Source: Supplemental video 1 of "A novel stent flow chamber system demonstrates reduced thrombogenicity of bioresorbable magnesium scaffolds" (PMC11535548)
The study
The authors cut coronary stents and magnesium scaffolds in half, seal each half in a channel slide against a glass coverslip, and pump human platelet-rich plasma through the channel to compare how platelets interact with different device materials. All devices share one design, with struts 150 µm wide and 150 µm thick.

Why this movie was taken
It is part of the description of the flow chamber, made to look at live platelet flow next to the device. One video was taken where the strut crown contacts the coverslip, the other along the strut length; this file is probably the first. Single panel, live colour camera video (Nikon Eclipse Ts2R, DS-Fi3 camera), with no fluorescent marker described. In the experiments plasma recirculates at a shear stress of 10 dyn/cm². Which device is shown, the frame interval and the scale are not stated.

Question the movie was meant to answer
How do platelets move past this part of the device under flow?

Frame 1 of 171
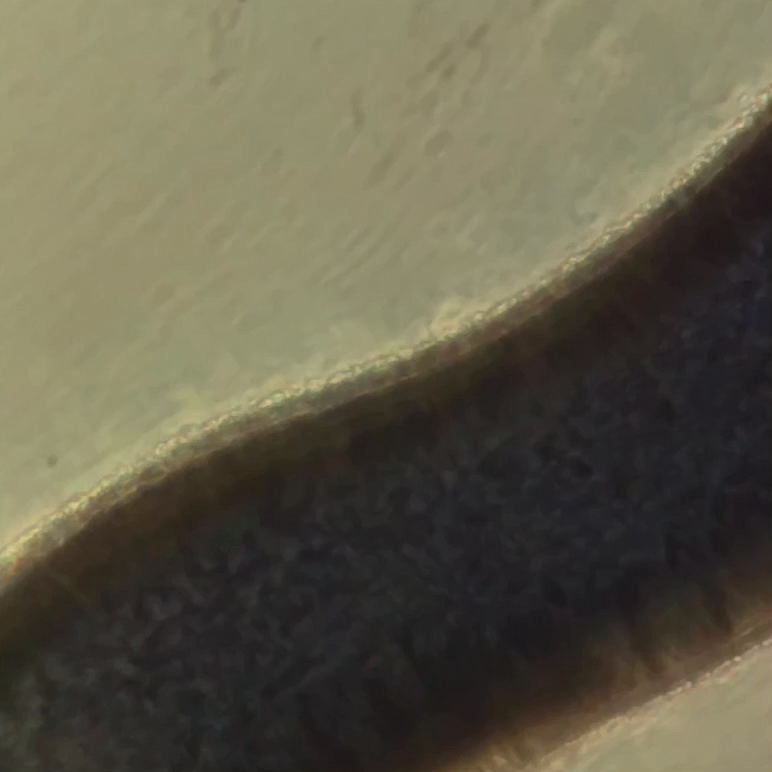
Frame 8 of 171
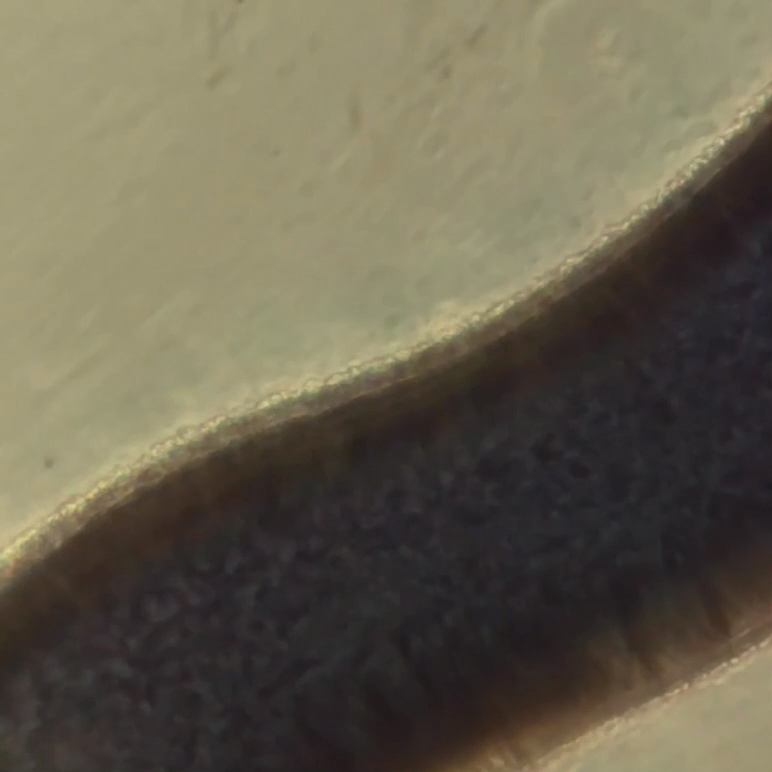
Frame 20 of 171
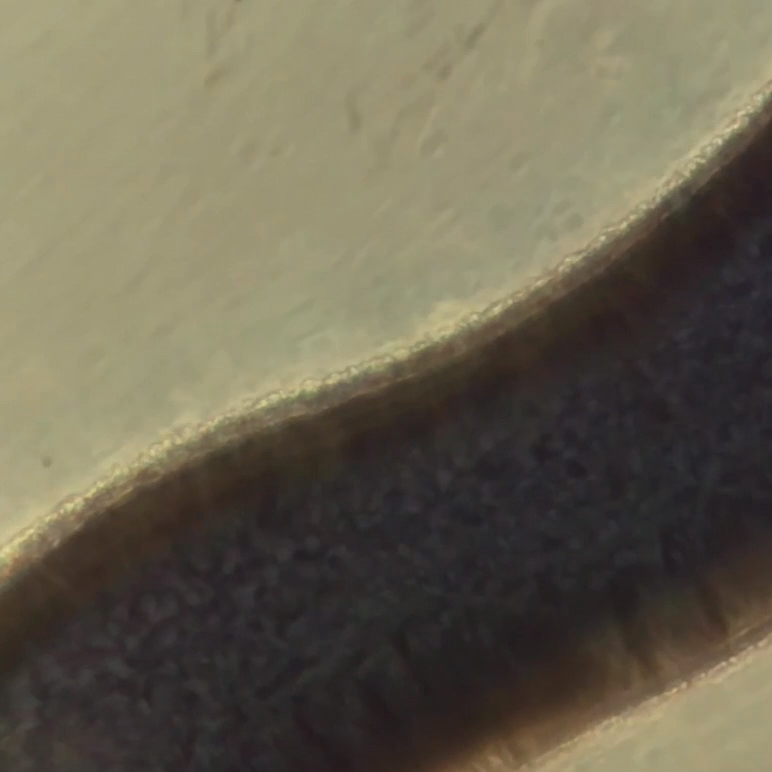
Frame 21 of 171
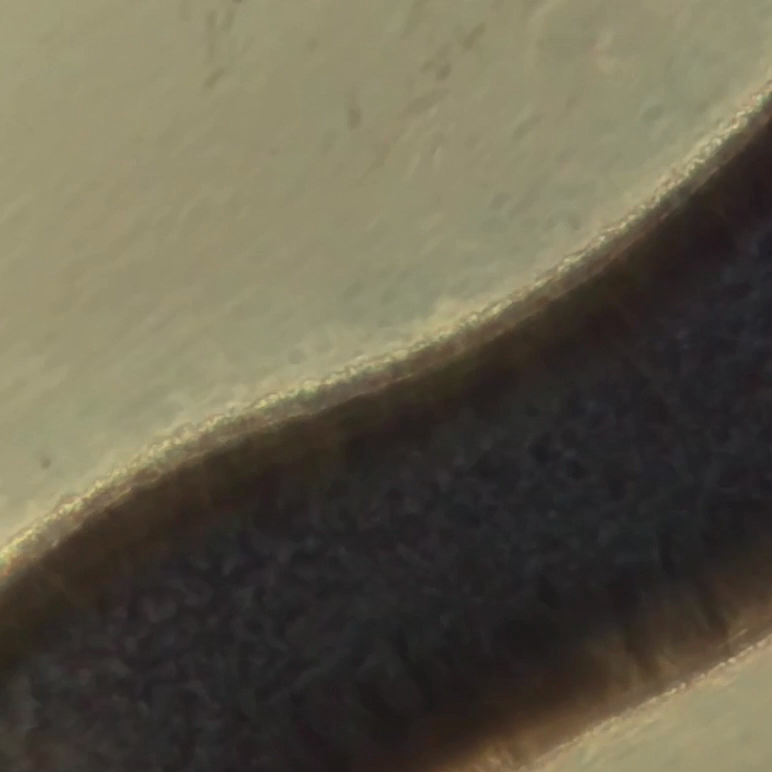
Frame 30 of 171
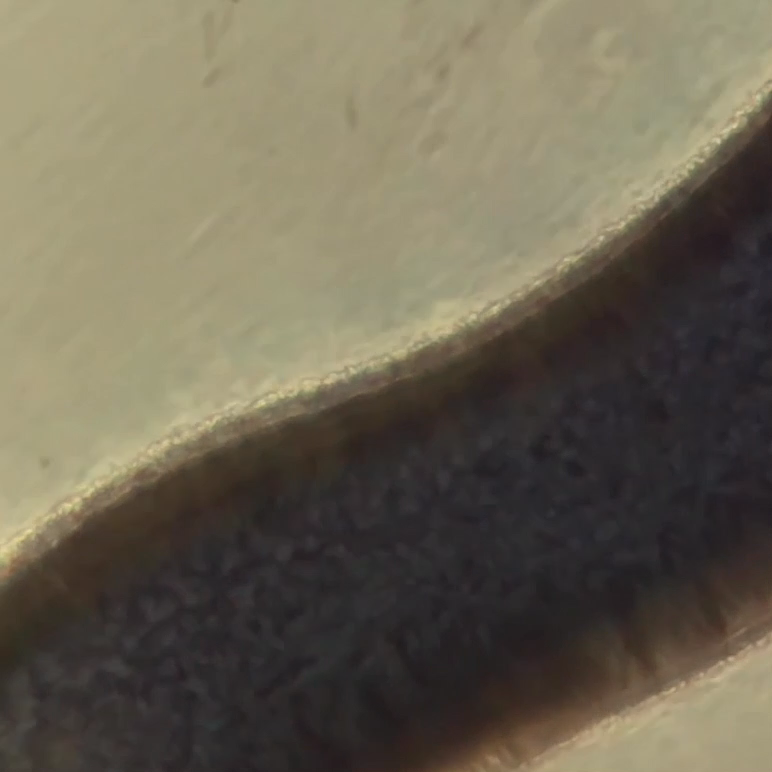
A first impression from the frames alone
Visible cells may be far slower than the stated shear stress implies, so the movie may show lower flow or only a thin layer beside the glass. The notes measure steps of about 6-10 µm per frame within a few tens of micrometres of the steep wall and 15-20 µm per frame farther out, assuming the dark band is 150 µm wide. With plasma viscosity near 1.2 mPa·s, 10 dyn/cm² is roughly 800 per second, so a free cell 30 µm from a fully sheared wall would travel about 24 mm/s. Covering only 7 µm per frame at that speed would need thousands of frames per second. At an ordinary video rate (an assumption, since the interval is not stated) the tracked cells move at only hundreds of µm/s. Three explanations are possible: flow was slowed for filming, the strut shelters this region, or focus selects cells within a few micrometres of the coverslip, where sideways distance from the strut says little about shear. The absence of capture here might then not apply to the 10 dyn/cm² experiments.

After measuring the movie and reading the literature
Filmed platelets are slow, probably near glass
The platelets that can be followed beside this one stent strut move only about 7-39 µm per frame, slower near the strut, which at an ordinary video rate (not stated) is far below mid-stream speed at the stated shear; the cause is untested, and cells close to the glass, shelter by the strut or a slowed pump could each explain it.

The tests that would decide this, frame rate, focal height and pump setting during filming, cannot be run: only frames are available and the paper gives none of them.

The slow motion itself is real in this movie. Correlating successive frames gives a step above the shuffled-frame null in 21 of 21 tiles, and the two halves of the movie agree in 15. In those 15 the step rises with distance from the strut, from about 7 to 39 µm (Spearman 0.75), taking the dark band as 150 µm. Injected blobs are recovered exactly. One of the 15 is probably a fixed mark, six tiles, mostly far ones, do not reproduce, and motion over two frames is only weakly shown. The reader's numbers fit the right half and middle and are low far away.

The crown movie only partly agrees. Seven of 23 tiles have reproducible moving cells, with steps of similar pixel size, but there is no slowing toward the device (Spearman -0.14), which removes my earlier claim.

What the slowness means is untested. At an assumed 30 frames/s the cells travel 0.2-1.2 mm/s, which 800/s reaches only 0.25-1.5 µm above the glass. The reader's comparison with 24 mm/s is misleading, because 30 µm sideways from a strut is not 30 µm above a sheared wall when the coverslip is also a no-slip surface. The faster tracked cells are thus compatible with full shear if only those skimming the glass are seen, and blur of a quarter to a third of a step would erase much faster ones. The slowest cells would sit lower than a platelet radius, so near the strut local shear should be below nominal if that frame rate holds. Motion that turns parallel to the left part of the strut suggests obstruction; slower pumping would also do it. A comparable study lowered shear tenfold to track particles near struts, and strut-sized ridges are known to create low-shear zones.

I give near-glass visibility, with some strut shelter, about 50%, and reduced flow for filming about 35%.

By content this file looks like the strut-length video, since the other shows a crown. I did not measure platelet capture, and the paper's conclusions rest on fixed, stained devices. The result is a gap in documentation and a familiar imaging bias, not new biology.

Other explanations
1. Flow reduced for filming, or filmed outside the 10 dyn/cm² run: about 35% as main cause. FOR: the pump's fluidic units sit in an incubator and the live videos are described only by camera and microscope; a stent particle-tracking study lowered shear to 0.1 Pa to follow particles at 20 frames/s; it needs no focus at the glass. AGAINST: nothing in the paper says so, and an account without a pump change exists. Undecidable without frame rate.
2. Strut shelter alone: about 7%. FOR: speed falls toward the strut (Spearman 0.75, 15 tiles) and flow turns along it. AGAINST: cells over 100 µm away still move only about 20-39 µm/frame; no such gradient in the crown movie.
3. High-speed recording replayed slowly: about 4%. It would remove the mismatch. From established knowledge the DS-Fi3 records at tens of frames/s; one search for its rate found nothing.
4. False or aliased matches: about 4%. AGAINST: 21 of 21 tiles above shuffled null, 15 of 21 reproduced, injection recovered. FOR: lag-2 peaks at about twice the step appear only in some left bins, two of them above z 3.3 (one probably wall-edge signal), and not clearly on the right, so multi-frame tracks are weakly shown; dense fast cells could in principle alias.

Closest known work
Nearest: PMC9333229 (opened, passages). Particles tracked near stent struts on the vessel floor at 20 frames/s; velocity reduced near wall and struts; tracks divert along struts before crossing; shear lowered to 0.1 Pa so particles could be followed over several frames, with simulation at 1 Pa. Same: slow near-wall, near-strut motion and the imaging-rate limit. Differs: 10 µm beads, whole stent in a tube, flow setting reported. What is left as new: only that this paper's own live clip shows platelet steps that an ordinary frame rate would not reconcile with mid-stream flow at its stated shear, without the settings to resolve it.
PMC5157135 (opened, passages): 100 µm ridges in an ibidi-driven chamber, 13 dyn/cm²; low shear and recirculation downstream, and near-zero shear just upstream of a strut in stented tubes. Same: shelter by strut-sized obstacles. Differs: no platelets.
PMC5552284 (opened, passages): platelet-rich plasma over magnesium alloys, ibidi pump, 6.81 dyne/cm² with flow simulation. Differs: flat samples, no live cell velocity in the passages read.
PMC7895599 (abstract opening only): simulated platelet adhesion around struts.

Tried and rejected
First windows and one bin set were dominated by wall jitter and edge texture; fixed by a flow-direction search and subtraction of long-lag correlation. Two runs returned no output and were rerun smaller (20, 32). My earlier statement that crown cells near the device are slower is withdrawn: tile test rho -0.14. Searched for a fast population over a larger range: peaks at 213 and 232 px are in implausible or edge-controlled positions, so none was measured and its absence is not shown. Looked for the original file and metadata: only frame images. Focal height cannot be measured from one plane.

